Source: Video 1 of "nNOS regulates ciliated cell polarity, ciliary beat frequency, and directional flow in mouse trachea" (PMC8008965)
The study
The authors examine the role of nNOS and nitric oxide (NO) in the multiciliated cells of the mouse trachea, using fixed-tissue imaging and live recordings of cilia and fluid flow in wild-type and nNOS knockout explants.

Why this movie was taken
It is part of the tests of chemical NO donors on live explants. Freshly dissected wild-type tracheas were cut lengthwise and flattened. Left panel, "wt": untreated; right panel, "wt+NOC7": with the NO donor NOC7 (10 µM in the text). The panels appear to show different fields. Green: cilia, live-stained with fluorescent wheat germ agglutinin. Red dots: most likely the 0.2 µm fluorescent beads added to follow fluid flow (bead colour is not stated). Typical acquisition was 65 frames per second for 5–10 s; the printed clocks appear to read seconds:hundredths, reaching about 6.4 s on the right. The left panel is blank by the last frame, a feature of the file layout. Scale bars 10 µm.

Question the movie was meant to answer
How do ciliary beating and bead movement compare between untreated and NOC7-treated wild-type trachea?

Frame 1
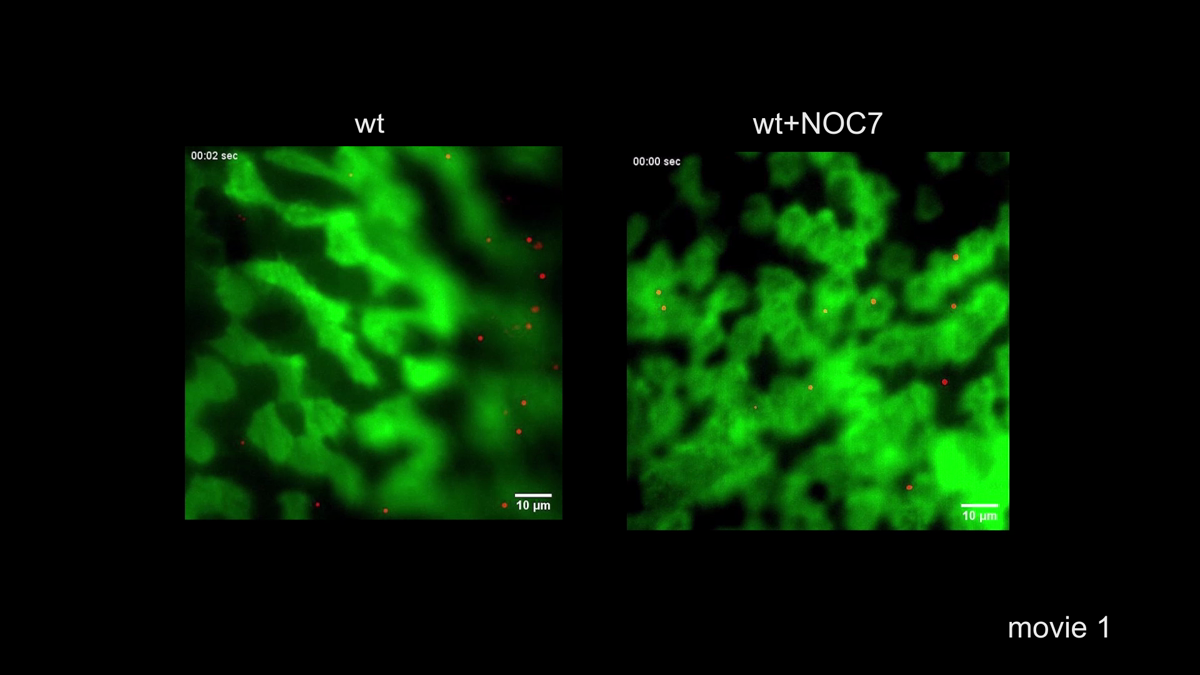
Multiciliated cells of the mouse tracheal lining are the pumps here. Each carries a few hundred motile cilia whose dynein motors burn ATP to bend the axoneme. In unstimulated mouse trachea they have been measured at about 9 beats a second, rising to roughly 17-23 when stimulated (PMC2654158), and together they drive fluid and mucus toward the larynx. Wheat germ agglutinin binds sugars on the ciliary surface, so the labelled patches are ciliary tufts, single or merged across neighbouring cells. The unlabelled gaps are probably apical surfaces of non-ciliated cells, mostly secretory.

NOC7 releases NO spontaneously, bypassing nNOS. In other airway preparations, NO can speed beating through soluble guanylate cyclase, cGMP and protein kinase G (PMC4588039). The test is whether extra NO changes beating and the transport of suspended beads, the probable red-channel tracers, in wild-type tissue whose own nNOS is intact.

At the start, both epithelia retain extensive ciliation. Untreated tufts form elongated, branching groups, some blurred where the tissue probably curves out of focus; treated tufts are rounder and more closely packed. These are different fields, so that contrast cannot be assigned to NO. The tracers are not sampling the two tissues alike: about nine are spread over the treated tufts, whereas most of the roughly twenty untreated ones lie over the out-of-focus side. One frame shows neither beat rate nor flow, so the pump's output is still unknown.

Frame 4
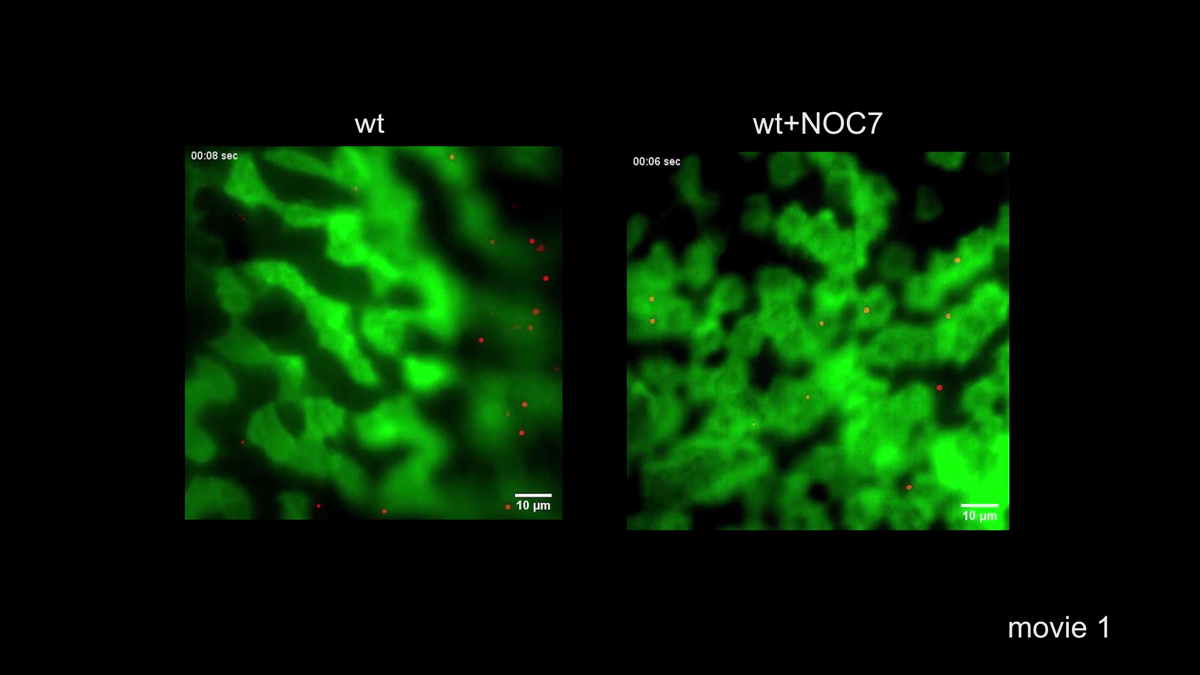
Cilia are beating in both tissues. The untreated tufts show it best: over about 0.1 s, parts of several in-focus tufts swing aside and then return close to their starting outline while the cell pattern stays put. That fits roughly one stroke-and-recovery cycle, about 9 beats per second, though four samples give only a rough estimate and faster beating could look the same. In the treated field, the changes inside the tufts are subtler and four frames give no usable rate yet.

Over treated cells, most beads move in broadly the same direction by about 2-5 µm, roughly 18-45 µm/s, so the tufts are probably polarized together and driving a shared current. One bead stays put and is probably stuck, and another creeps only about 1 µm. Most untreated beads shift less than 1 µm, yet nearly all of them drift the same way at about 5-11 µm/s, so they are being carried and only a few are stuck. One over the in-focus tufts moves about 3-4 µm, as fast as many treated beads. Because the slow ones lie over the blurred, probably curved region, height above the cilia could explain the difference as well as NO.

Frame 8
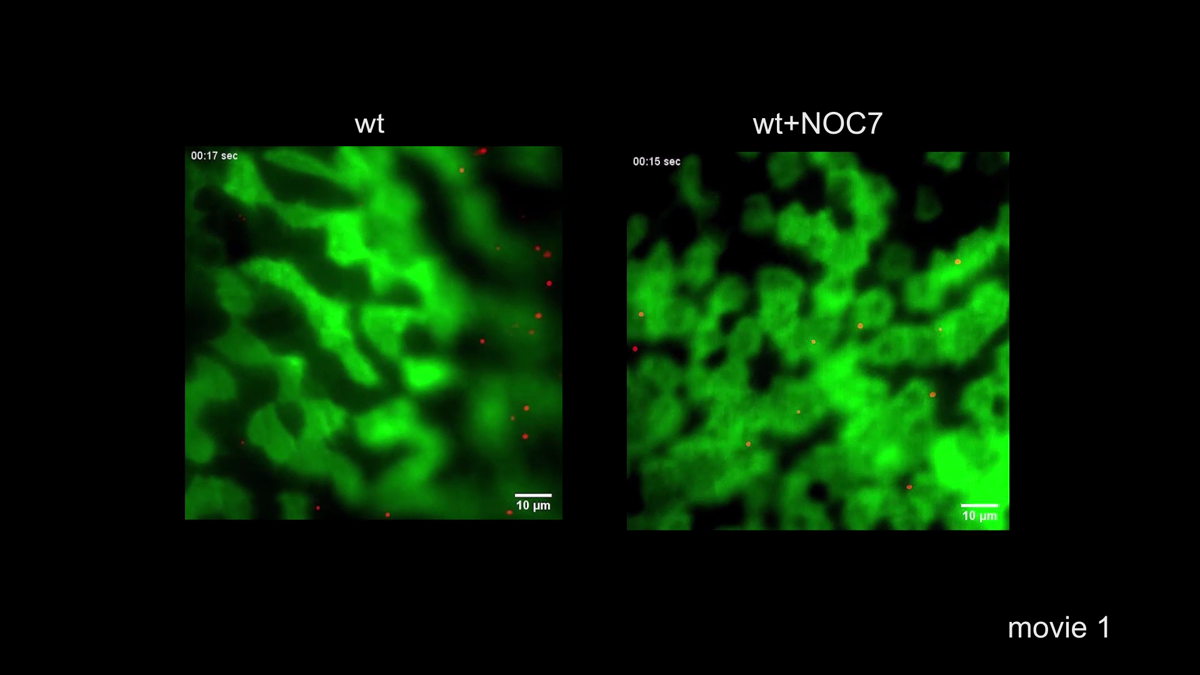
Both epithelia are moving fluid in a consistent direction, but the tracers over NOC7-treated cells travel faster. Most mobile beads there cover about 4.5-5.5 µm in 0.14 s, roughly 30-38 µm/s on near-parallel paths; one near the field edge approaches 60 µm/s. Such agreement across many tufts suggests that the cilia share an effective-stroke direction.

Untreated beads also drift together, mostly at 8-17 µm/s, and only a few stay put and may be stuck. Another crosses a tuft at about 30 µm/s, as fast as treated beads, then slows and dims, perhaps changing depth.

In-focus untreated tufts swing away and regain a similar outline after about 0.11 s, supporting roughly 9 beats per second. The treated tufts shift too, but this short stretch gives no rate for them, so the faster transport cannot yet be assigned to faster beating. NO could contribute, but so could ciliary density or bead height, since many untreated tracers lie over out-of-focus tissue.

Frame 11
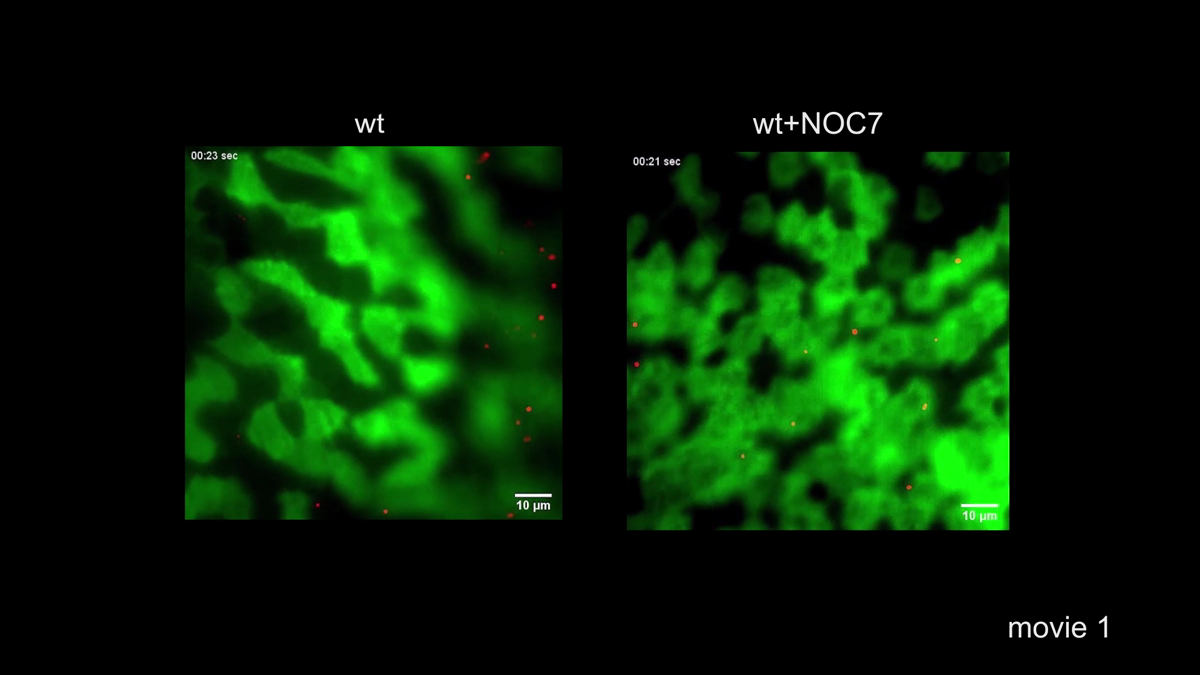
Transport stays faster and more uniform over the NOC7-treated cells. Most mobile beads cover about 2-4 µm in 0.11 s, roughly 20-40 µm/s. Their nearly parallel paths fit a current driven by tufts sharing one polarity, while two beads hold still and are probably stuck or sheltered.

The untreated epithelium pumps less uniformly in speed but not in direction. Beads near its out-of-focus side move together at about 6-23 µm/s. A few beads across the tissue shift back by up to about 2 µm, but these hardly advance over the longer run and the next frames undo the shift, so they are probably held to the surface and jostled by the cilia beneath them. They do not show a reversed current.

Untreated in-focus tufts again lean aside and regain their outline in about 0.11 s, supporting roughly 9 beats per second. This interval alone is too short to rate the treated tufts, so NO could be raising beat frequency, or field geometry alone could explain the difference in transport.

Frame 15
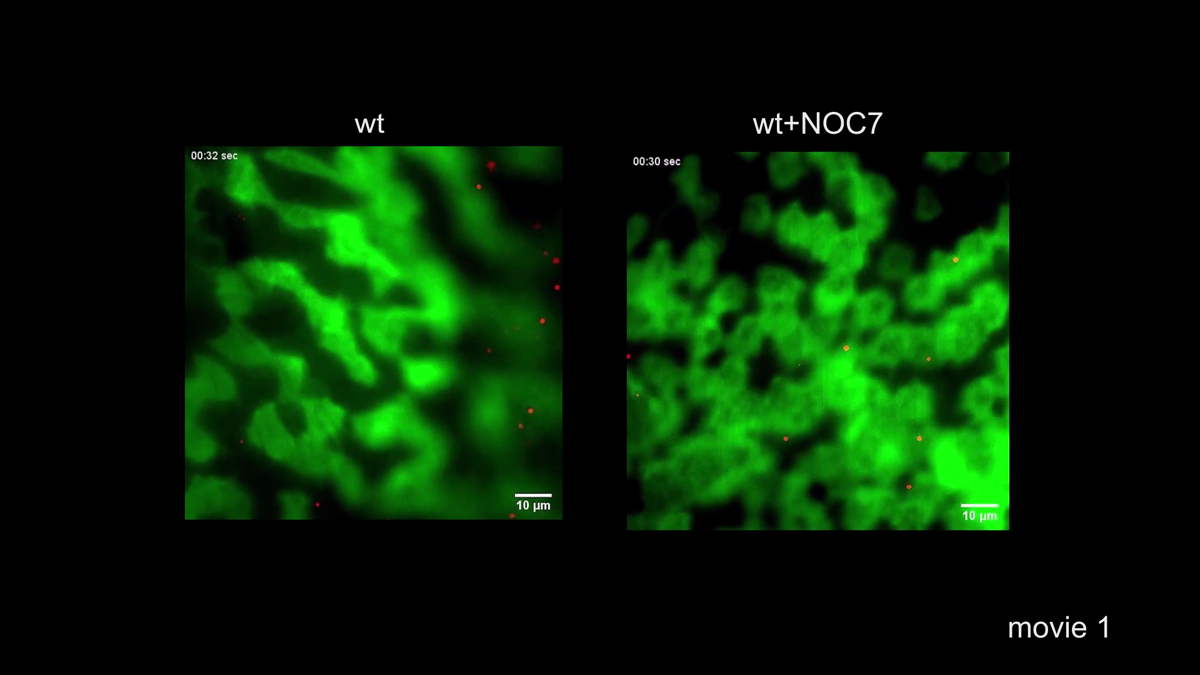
Untreated cilia are holding a steady rhythm. In-focus tufts recover an earlier outline about every 0.11 s, and a second, different posture recurs on the same schedule. That makes roughly 9 beats per second firmer, and the coordinated lean across linked tufts suggests neighbouring cells share a stroke axis. The treated tufts are rhythmic as well: over the first half second their fine texture also tends to come back after about 0.11 s, though less sharply, as expected if cells there are less alike in rate or phase.

The untreated tracers that move all drift in one broad direction, mostly at 6-15 µm/s, with one near 25. One of the faster beads advances about 3 of its 4 µm in two of the four steps, perhaps pushed by an effective stroke.

NOC7-treated cells still move beads faster, most at about 27-39 µm/s and two near the field edge at about 47, along almost parallel paths, while the same two stay in place. Since both tissues show a similar apparent rhythm, faster transport need not mean faster beating, and whether NO contributes remains open.

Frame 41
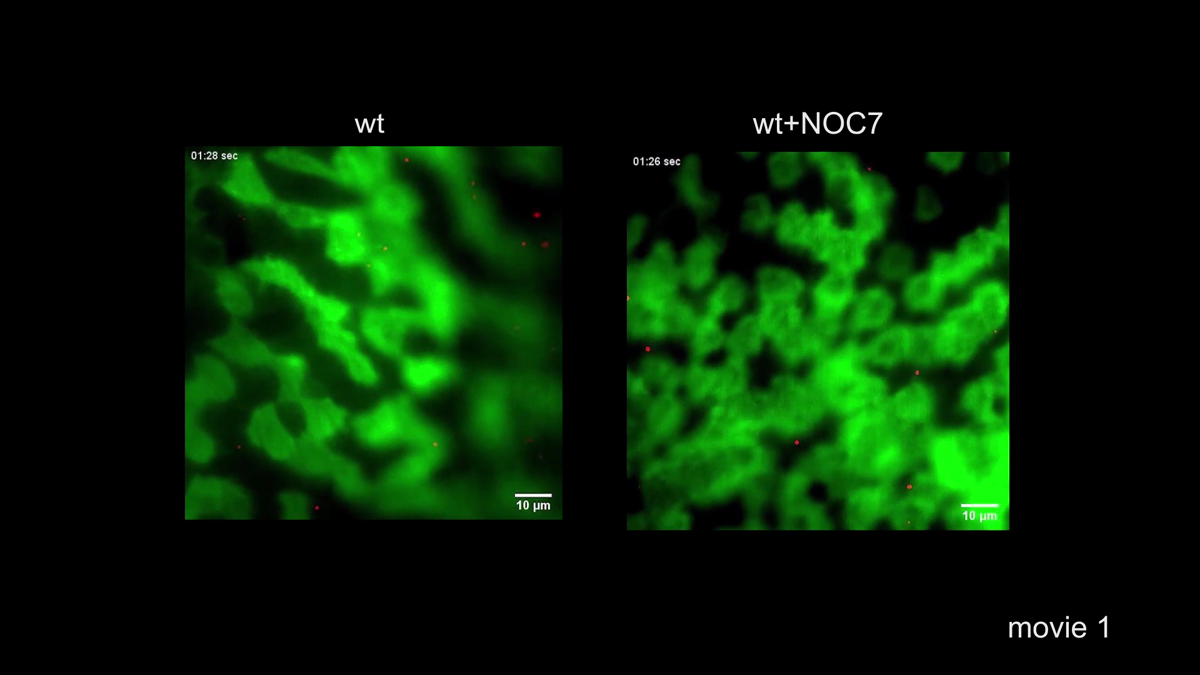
Over roughly eight beats, the untreated cells show that they too can drive fast flow. One bead crossing a tuft covers about 19 µm at an average near 50 µm/s, alternating surges with near-pauses. The surges come about three frames apart, the same interval at which the tufts repeat their posture, as if each effective stroke carried the bead forward and each recovery stroke let it rest. Two others over in-focus tufts average about 34-38 µm/s, while beads over the blurred side manage only about 12-20. Position relative to the cilia therefore matters at least as much as treatment.

Over treated cells, a bead that had been parked above one tuft is let go. It slips across an unlabelled gap and over the neighbouring cells, covering nearly 19 µm in about 0.5 s, roughly 35 µm/s, close to the speed of beads around it. It had probably adhered weakly or sat in a sheltered spot until the current took it. Two other beads glide about 29-32 µm on parallel paths at 30-34 µm/s, so the shared current persists, and one bead remains stuck. Tuft layout is unchanged in both tissues.

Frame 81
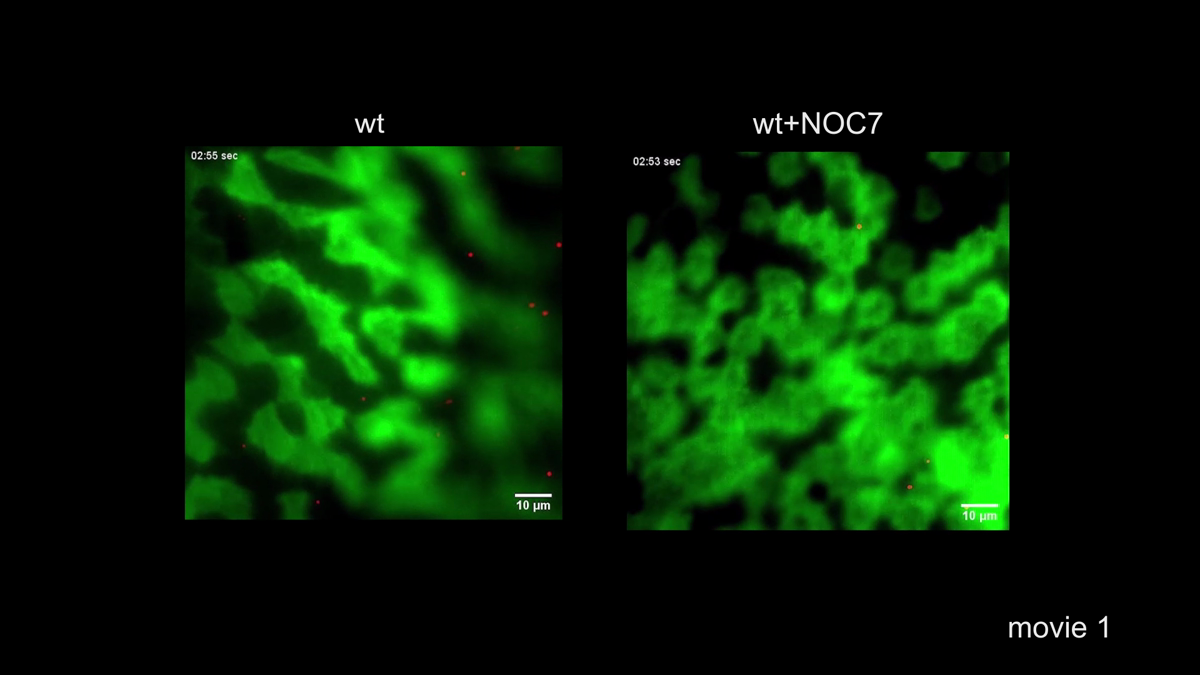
Both epithelia keep pumping after roughly a dozen more beats. The untreated cells now carry some beads faster than the treated ones. One bead passing over their tufts covers more than 20 µm at around 65 µm/s, and another beside a tuft about 15 µm at around 46 µm/s. Beads over the blurred side advance only about 13-20 µm/s, in uneven steps that fit pulses of drag from successive effective strokes.

Under NOC7, several beads glide at about 25-30 µm/s and one near the field edge reaches about 60, while another above a tuft lingers and averages only about 11. So treated flow is not uniform, and fast untreated tracks weaken the idea that NOC7 alone speeds transport; proximity to beating cilia probably explains more of the spread.

Untreated tufts still return to a slanted posture after about 0.11 s, so their rhythm has held. Treated tufts also keep cycling, most appearing near 7-10 per second and some above 11, a wider spread than in the untreated field. Tuft layout is unchanged in both fields.

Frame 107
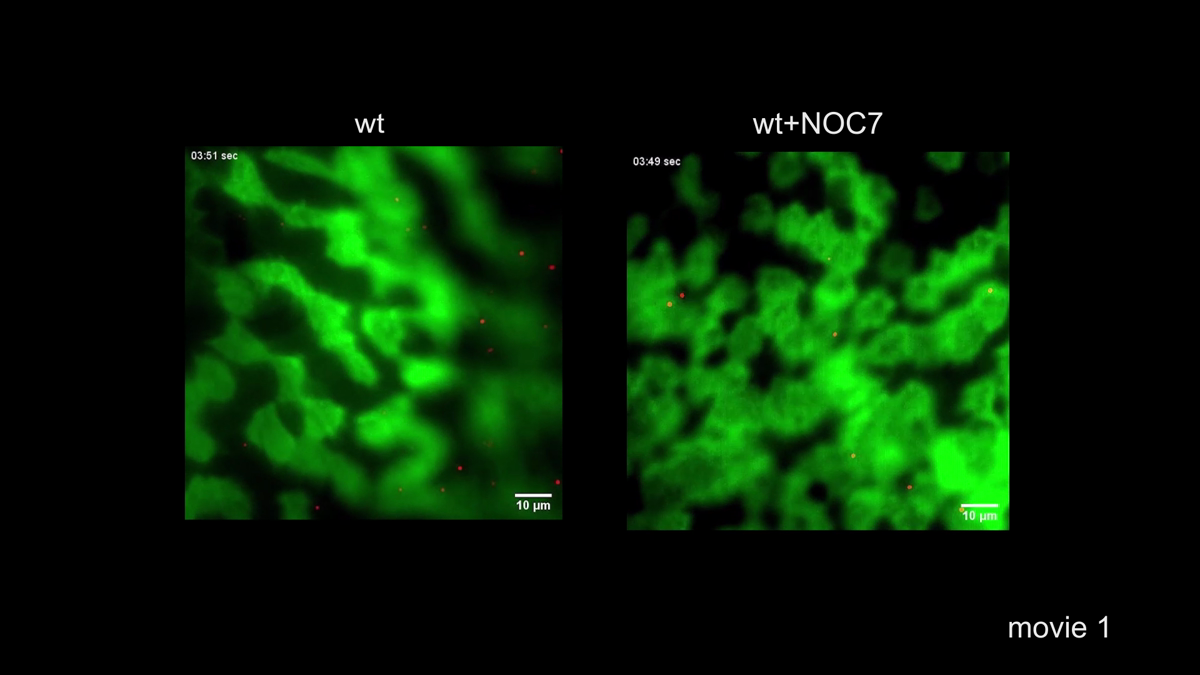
Untreated cilia are keeping time through several successive beats. One in-focus tuft alternates between an upright and a slanted outline, each posture returning about every 0.11 s, or roughly 9 beats per second. Fine projections along neighbouring tuft margins are probably cilia or small bundles caught mid-stroke.

Their current depends on location. Two beads entering over the tufts average about 43 and 69 µm/s, while others over the out-of-focus side move at about 8-28 µm/s. The faster one travels in surges, almost halting for two frames before leaping up to 5 µm in a single frame. Such stop-and-go travel fits contact with, or close approach to, the beating layer, though a change in height could add to it.

NOC7-treated cells sustain a steadier, shared current: most beads across the field follow similar paths at about 18-40 µm/s, and one stays stuck. Treated speeds fall within the untreated range, so this interval shows no clear NO-driven acceleration over tufts. The treated tufts also recover their texture after about 0.11 s, so both fields keep a similar apparent rhythm. Tuft layout is unchanged.

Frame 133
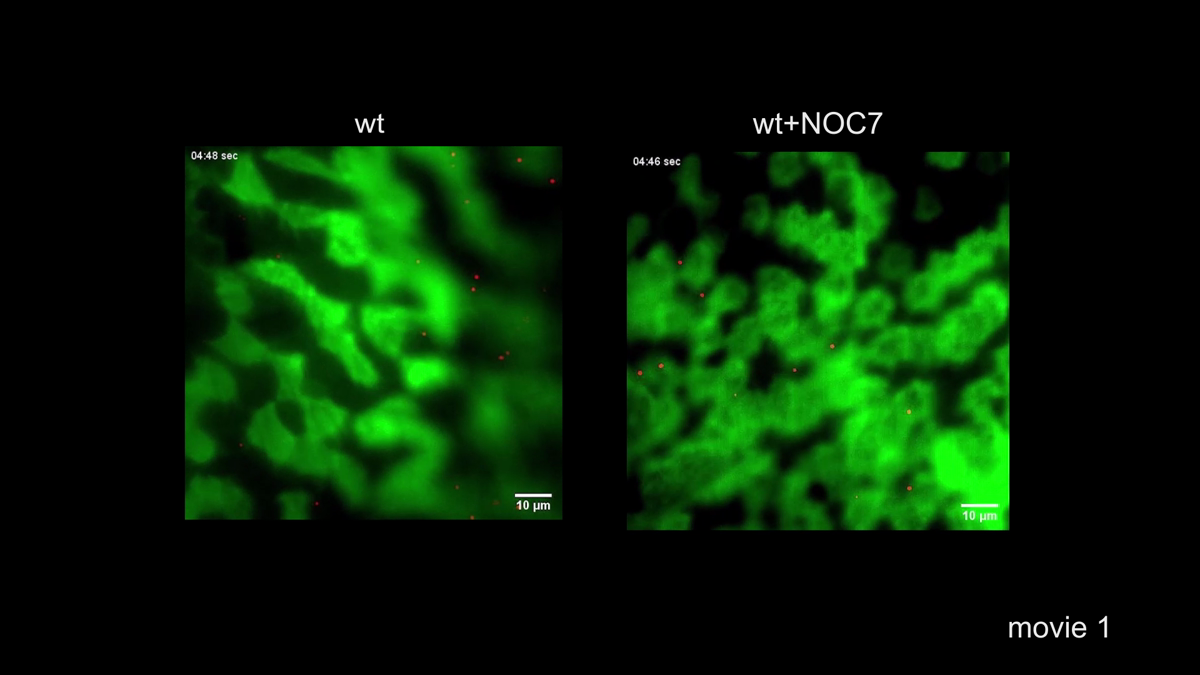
The two epithelia drive beads at nearly the same speed where beads cross tufts, so this interval again shows no NO-driven acceleration.

Untreated beads over tufts travel at about 28-36 µm/s, and most NOC7-treated beads glide at about 30-39 µm/s. The difference between the fields comes mainly from the many untreated tracers over out-of-focus tissue, which lower the average. The steady untreated posture cycle is roughly 8-9 beats per second. That matches the 8.9 Hz reported for unstimulated excised mouse trachea (PMC2654158), although at about 28 frames per second faster beating could masquerade as slower.

Over the untreated blurred side, one pair travels together at about 18 µm/s. In a second pair, the upstream bead moves at about 12 µm/s and closes on a neighbour moving only about 4. Such unequal speeds so close together suggest sheared flow, probably with beads at different heights above the cilia. Tuft layout is unchanged in both tissues. Treated tufts keep cycling, typically at an apparent 7-10 per second but differing more from cell to cell than the untreated ones.

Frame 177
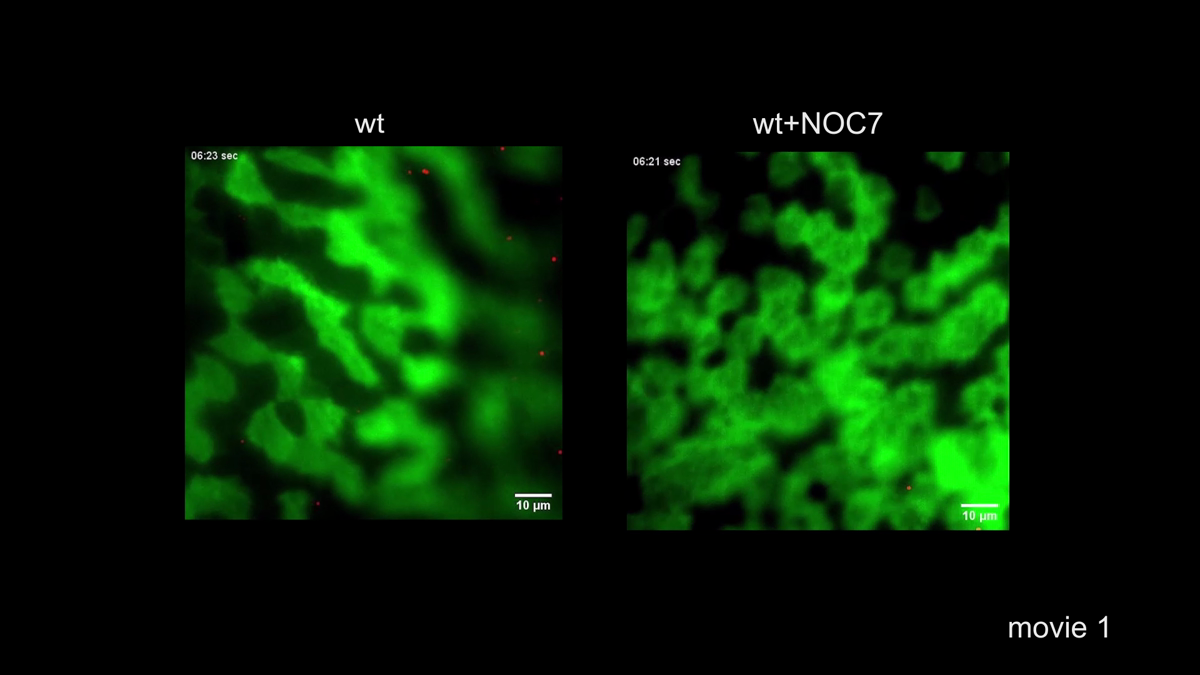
Both epithelia are still beating. The field over NOC7-treated cells has lost nearly all its tracers: about ten beads were there 1.6 s ago, but from about 5.8 s only one to three remain in any frame, including one that has never moved and is probably stuck. The last mobile beads leave along the usual path at about 30 µm/s, so the shared current carried them off and few arrived to replace them. The treated tufts keep their rhythm while this happens, so loss of tracers is not evidence of a stalled pump.

Untreated cells still move beads unevenly. One bead crosses tufts at about 43 µm/s, including a leap of about 5 µm within one frame, before it fades, probably by changing depth. Others over the out-of-focus side mostly manage 4-20, with occasional ones near 40. Two near the in-focus tufts make no headway and are probably stuck; they rock slightly in place, as if the cilia beneath were jostling them. An in-focus tuft regains its upright posture roughly every 0.11 s, or about 9 per second, with the same risk of undersampling.

Tuft layout is intact in both tissues. With similar apparent rhythms and different fields, the movie shows working pumps in both but no clear NO-driven acceleration.

